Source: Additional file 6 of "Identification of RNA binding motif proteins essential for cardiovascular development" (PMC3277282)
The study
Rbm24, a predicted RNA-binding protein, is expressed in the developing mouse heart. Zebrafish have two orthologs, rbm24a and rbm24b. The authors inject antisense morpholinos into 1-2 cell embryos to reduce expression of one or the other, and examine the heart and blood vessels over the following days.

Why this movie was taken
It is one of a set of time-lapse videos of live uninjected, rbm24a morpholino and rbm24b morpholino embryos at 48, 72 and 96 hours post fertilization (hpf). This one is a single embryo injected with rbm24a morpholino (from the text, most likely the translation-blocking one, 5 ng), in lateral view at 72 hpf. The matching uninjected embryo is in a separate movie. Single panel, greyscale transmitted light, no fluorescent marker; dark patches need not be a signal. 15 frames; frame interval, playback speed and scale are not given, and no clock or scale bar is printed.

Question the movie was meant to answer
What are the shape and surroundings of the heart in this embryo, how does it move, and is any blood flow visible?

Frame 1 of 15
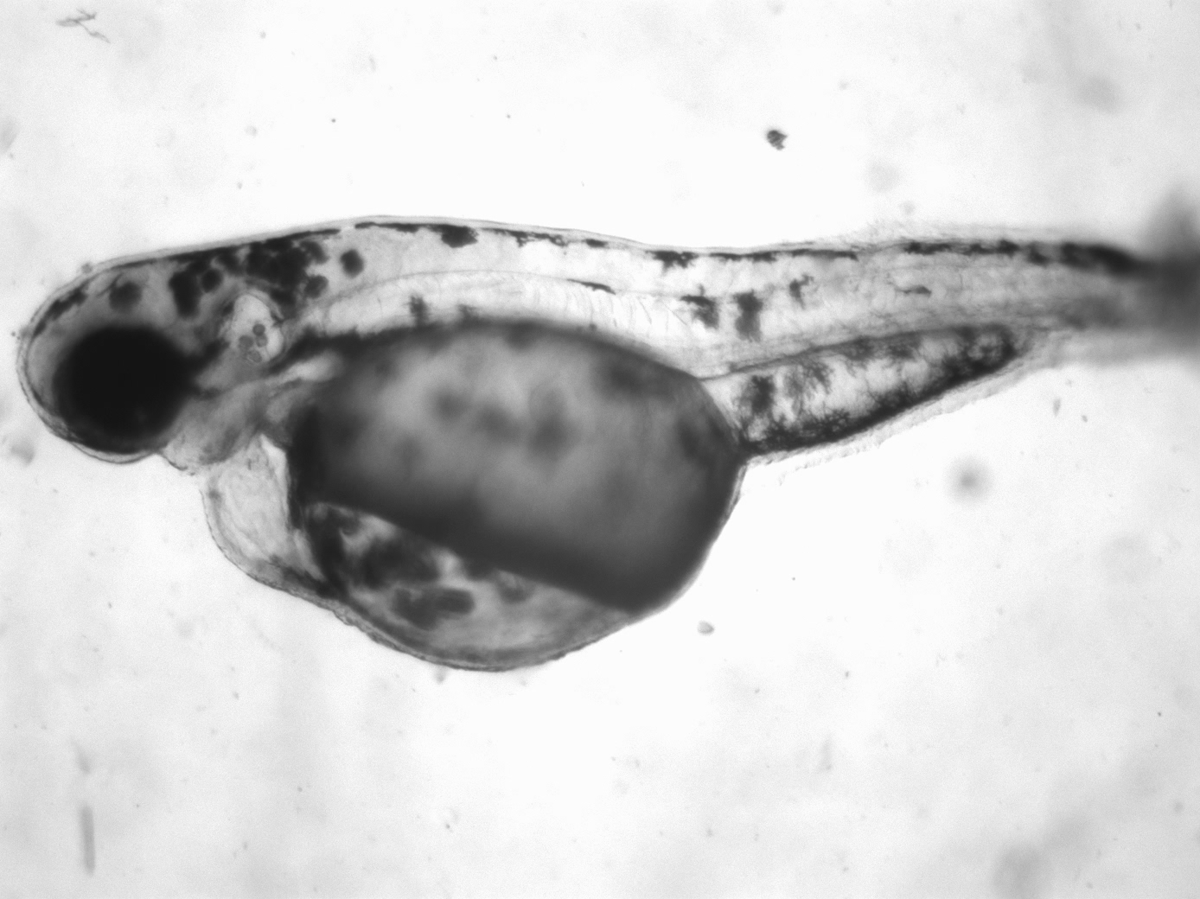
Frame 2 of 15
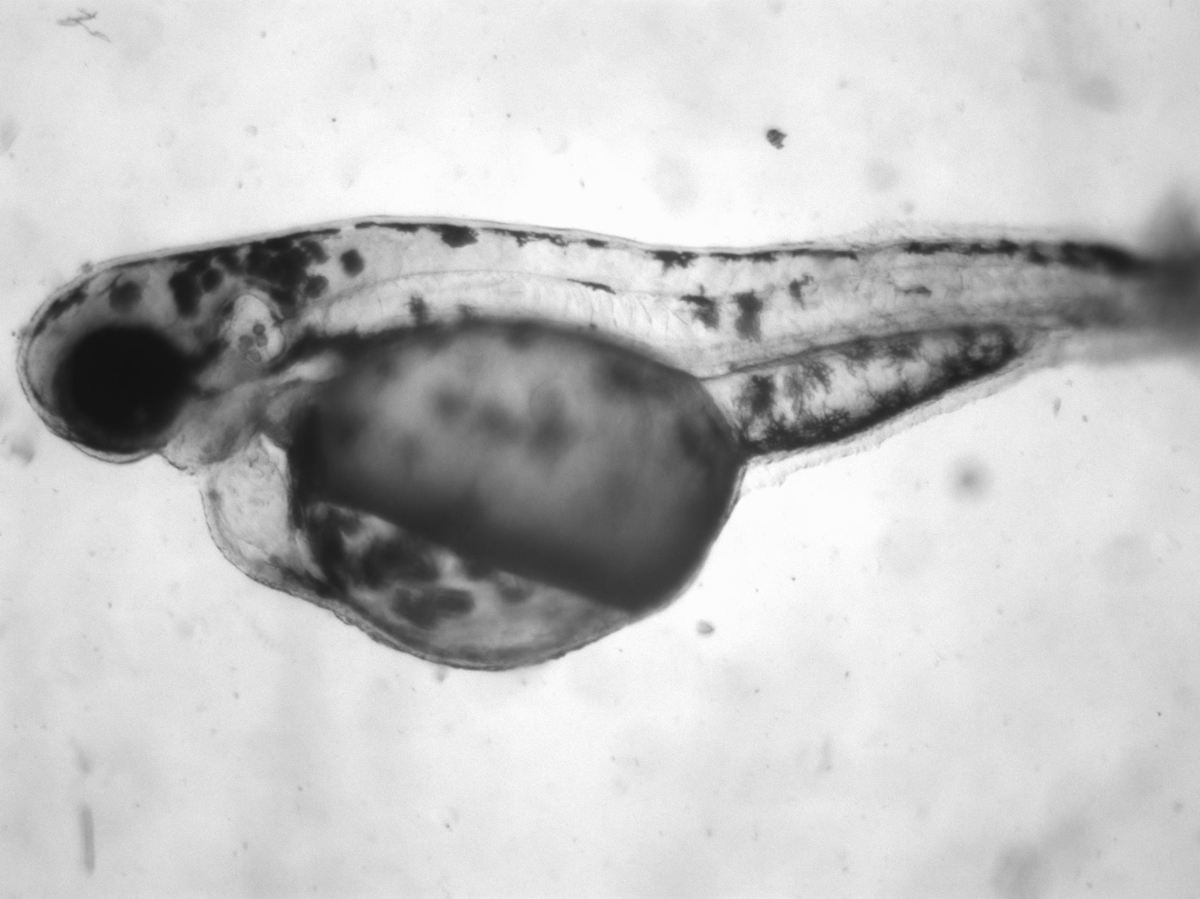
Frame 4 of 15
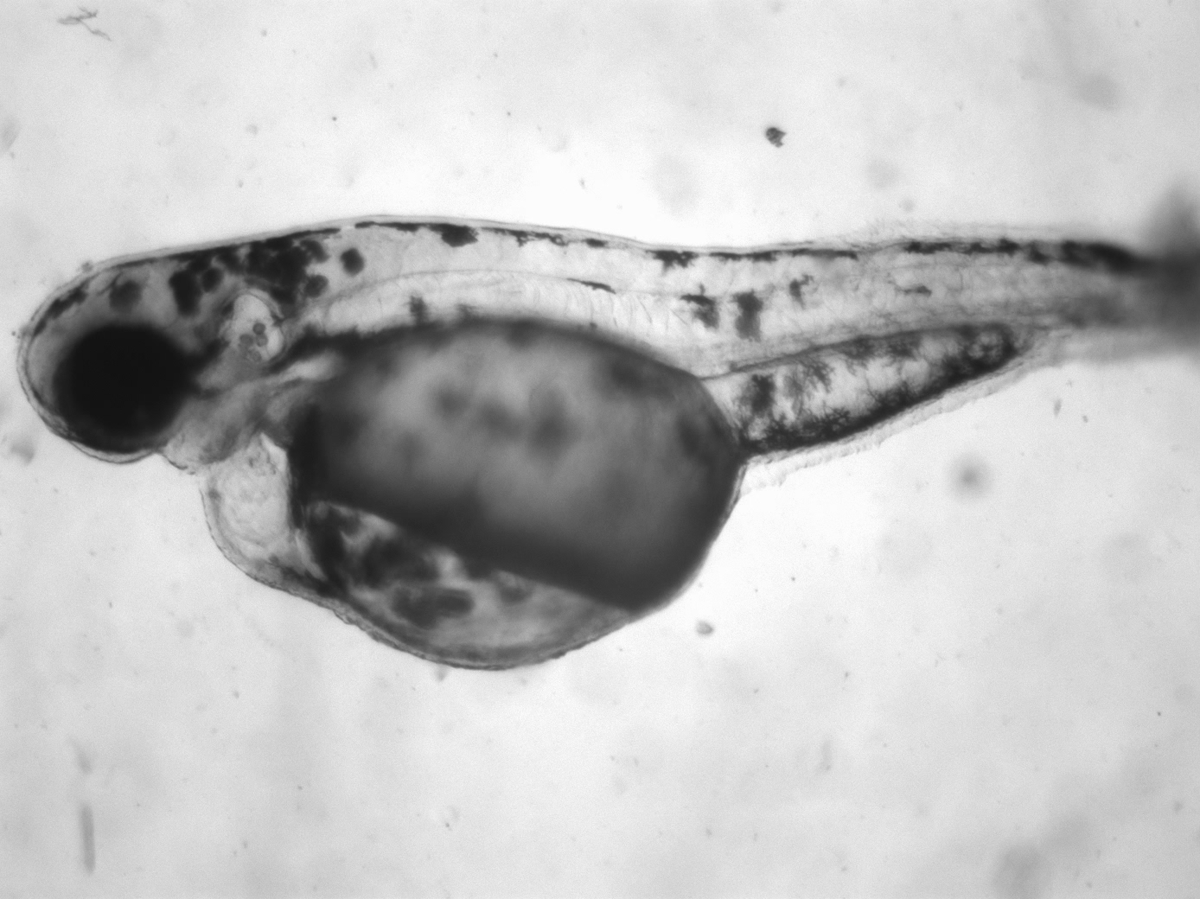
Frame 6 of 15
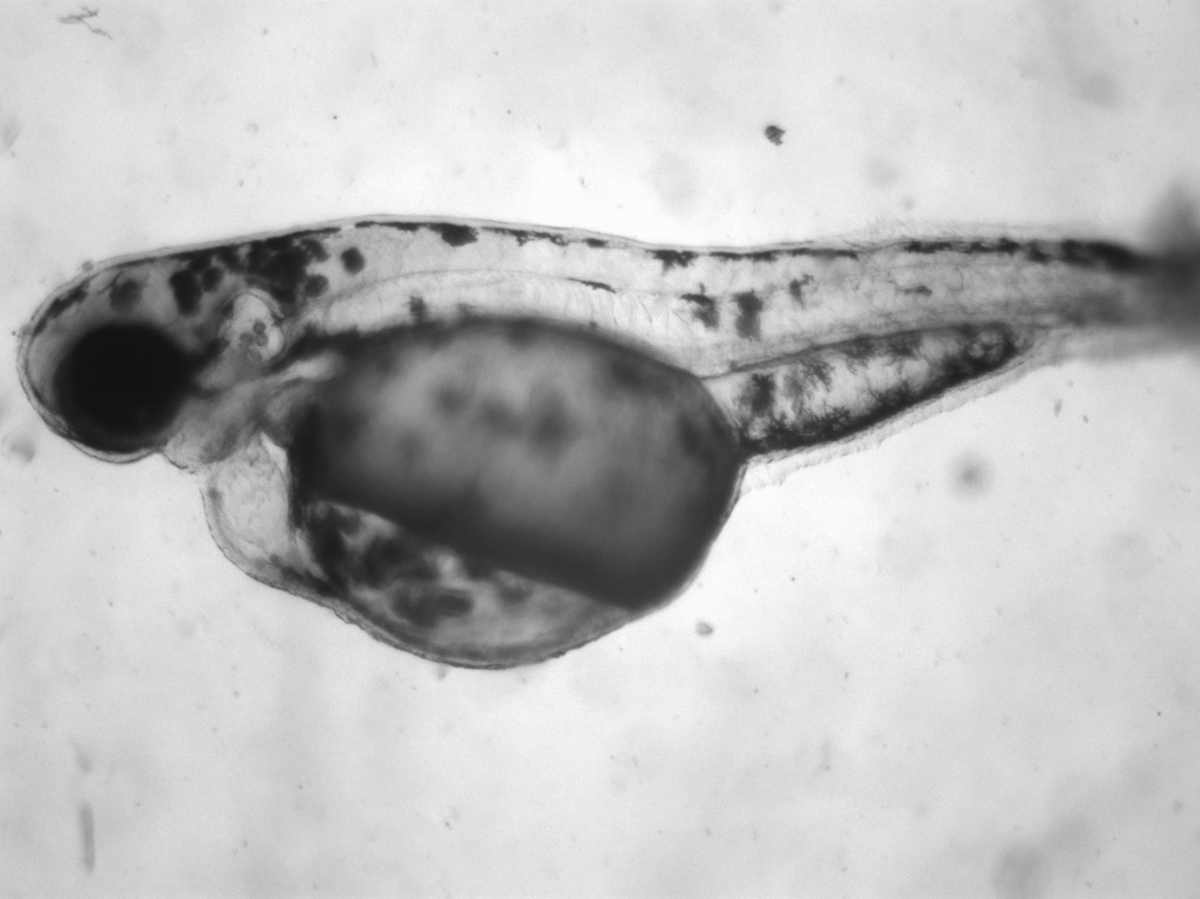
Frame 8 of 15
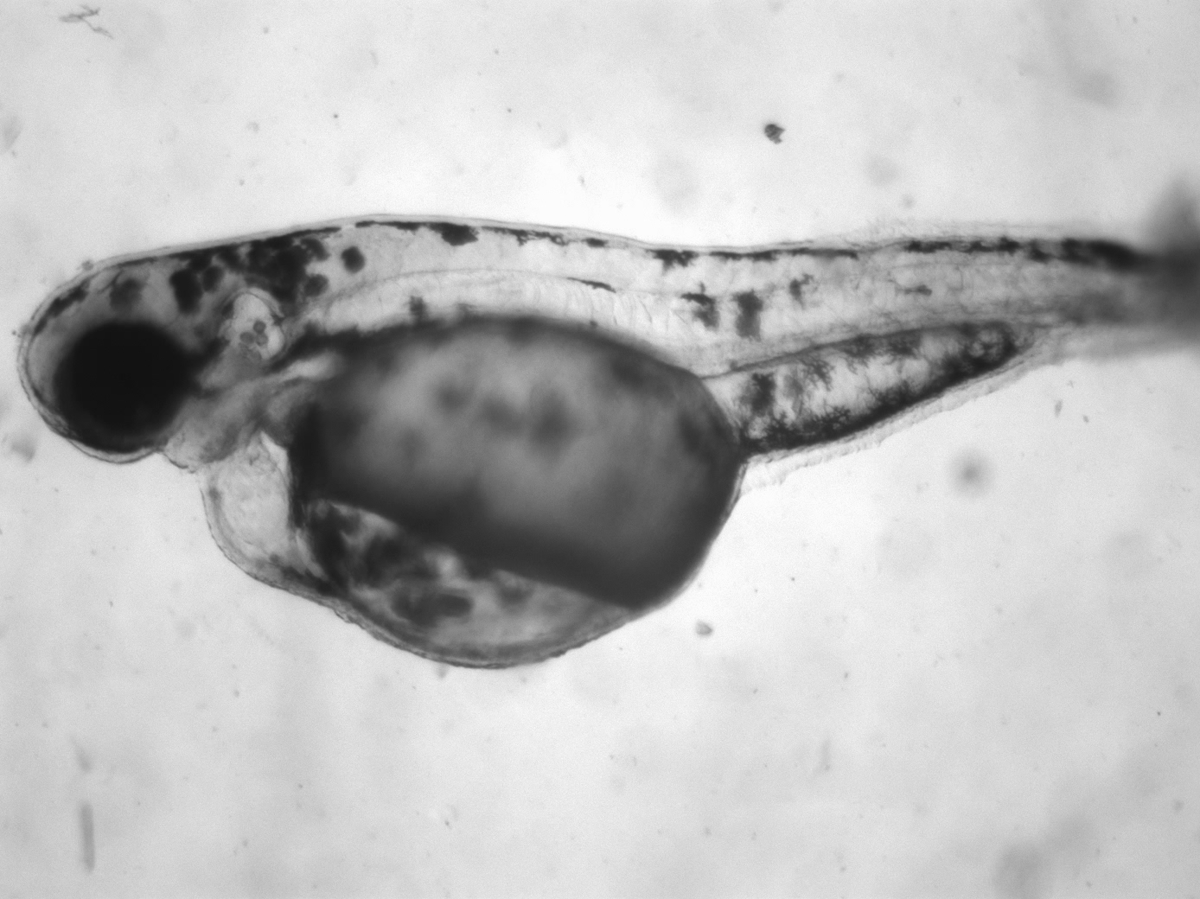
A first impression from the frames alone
The heart's contracted shapes return at a near-regular spacing of about four to five frames. Seen (from the frame-by-frame shape record in the notes): contracted or partly contracted shapes fall at frame 1, frames 4-5, 9-10 and 14-15, with wide shapes in every frame between (2-3, 6-8, 11-13). The notes call rate and rhythm unreadable, but in frame units the spacing is orderly, which random sampling of a beat would not be expected to give over four groups. Inference: either the movie resolves each beat and the rhythm is regular, or a faster regular beat is aliased to this apparent period. Both would mean preserved pacemaking and conduction with weak stroke, placing the defect downstream of rhythm. Four groups are few, and frame 1 fits slightly less well than the rest.

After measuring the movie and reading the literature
Morphant heart labelled irregular shows an orderly sequence
In a 15-frame movie of one zebrafish embryo with reduced rbm24a, the heart's squeezed shape returns every 4 to 5 frames, more orderly than shuffled frames although the paper calls its beat markedly irregular; the frames are too few to show the true rate, prove regularity or locate the defect.

Two limits come first. The frame interval is not given, so beat rate and true regularity cannot be tested here. And when the first eight frames were used to predict the rest, the prediction was positive but not significant (p = 0.147 and 0.052).

The heart of this embryo is a wide, unlooped bag whose walls move by 7-10 pixels. The first reader saw its squeezed shapes return every four to five frames, and that is what the pixels show. The dorsal wall is drawn in at frames 1, 5, 10 and 14-15, and the ventral wall follows. Frames 1, 5 and 14 share a fully contracted shape, 10 and 15 a weaker one, and 4 and 9 a different shape one frame before contraction. All five measures give a period near 4.6 frames that shuffled orders rarely match (p = 0.002 to 0.047). It survives dropping the first or last frame, and none of five static regions shows it. The reader's own argument, four even groups, arises by chance in 12-15% of cases.

What the period means is inference. All five other movies opened show order too, but only three cover several apparent cycles. Their periods do not follow the paper's mean rates: were every beat resolved, frame intervals would have to differ sevenfold between files. At one interval, this morphant would beat nearly three times faster than its control, where the paper reports slower. So with one interval at least some of the six movies must be aliased, and this one probably is. A common-interval fit did not recover the interval.

The caption of this movie calls the contraction markedly irregular. If the beat is aliased, simulated variation of 15-20% between beats would usually have destroyed the order. If it is resolved, only about three cycles are present and 30% variation still fits in a third of runs. So these frames do not show marked irregularity, but they do not prove a regular beat either, and the authors may have watched the embryo for longer. All six figures and four supplements were opened; Fig. 4 gives mean rates only, and I found no interval or regularity measure.

The reader's last step, that pacemaking and conduction are preserved and the defect lies downstream, is not supported. Conduction was not measured, mean rate is reported as reduced, and controls show apparent order too. Weak contraction after Rbm24 loss is already in the literature, as cited in PMC5359592. What is left as new is small: one clip labelled irregular is more orderly than chance. High-speed video of the same stage would settle it.

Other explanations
1. Beat truly resolved at 4-5 frames per cycle (about 30%). For: a distinct shape precedes full contraction at frames 4 and 9 (2 occurrences; not seen at 13). Against: cross-movie mismatch, which is indirect. Lumen texture did not decide (best-shift correlation 0.36-0.68, no trend with lag).
2. Irregular beat, as the caption says, that looks ordered in 15 frames (about 25%). For: split-half prediction not significant, group spacing 12-15% by chance, wide tolerance if resolved. The authors may also have watched the live embryo for longer. Against: shuffle p = 0.002-0.047.
3. Drift, illumination or camera artefact (<3%). Against: static regions 0 of 5 periodic, order survives dropping frame 1, the bright one; drift smooth; no duplicate frames.
4. Beats alternating in strength, or 2:1 block, undersampled: not excluded; contraction at 10 is weaker than at 5 and 14.

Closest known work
Nearest: PMC3277282 (opened): same movie and slow mean rate; it calls the rhythm markedly irregular, without an interval measurement. Left as new: only that these 15 frames are more ordered than chance and do not by themselves show irregularity.
PMC2664803 (opened, passages): measures heartbeat regularity in zebrafish video by spectral analysis, with terfenadine as an irregular case; same kind of question, but calibrated video and another perturbation.
PMC5359592 (opened, passages): cites Poon et al. 2012 (not opened) for Rbm24 in sarcomere assembly and contractility in zebrafish; no rhythm data in the passages read.
PMC7773828 (opened, passages): rbm24a mutants have severe heart defects and die by 9 dpf; no rhythm data in the passages read.
PMC6538757, PMC4149414: seen in search only.
Aliasing of a periodic motion by sparse frames is established knowledge; a check found no zebrafish-specific paper.

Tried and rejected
Phase-correlation drift locked onto fixed pattern; replaced by least-squares matching. Bright-gap mean uninformative. Group-spacing count not significant (12-15%). Lumen texture as a clock inconclusive. First pass on S3 and S9 dominated by whole-body drift; repeated after registration. One common frame interval for six movies fits no better than random frequencies (best score -20.5; null median -22.8, lower is better). Split-half prediction not significant (p = 0.147 and 0.052).

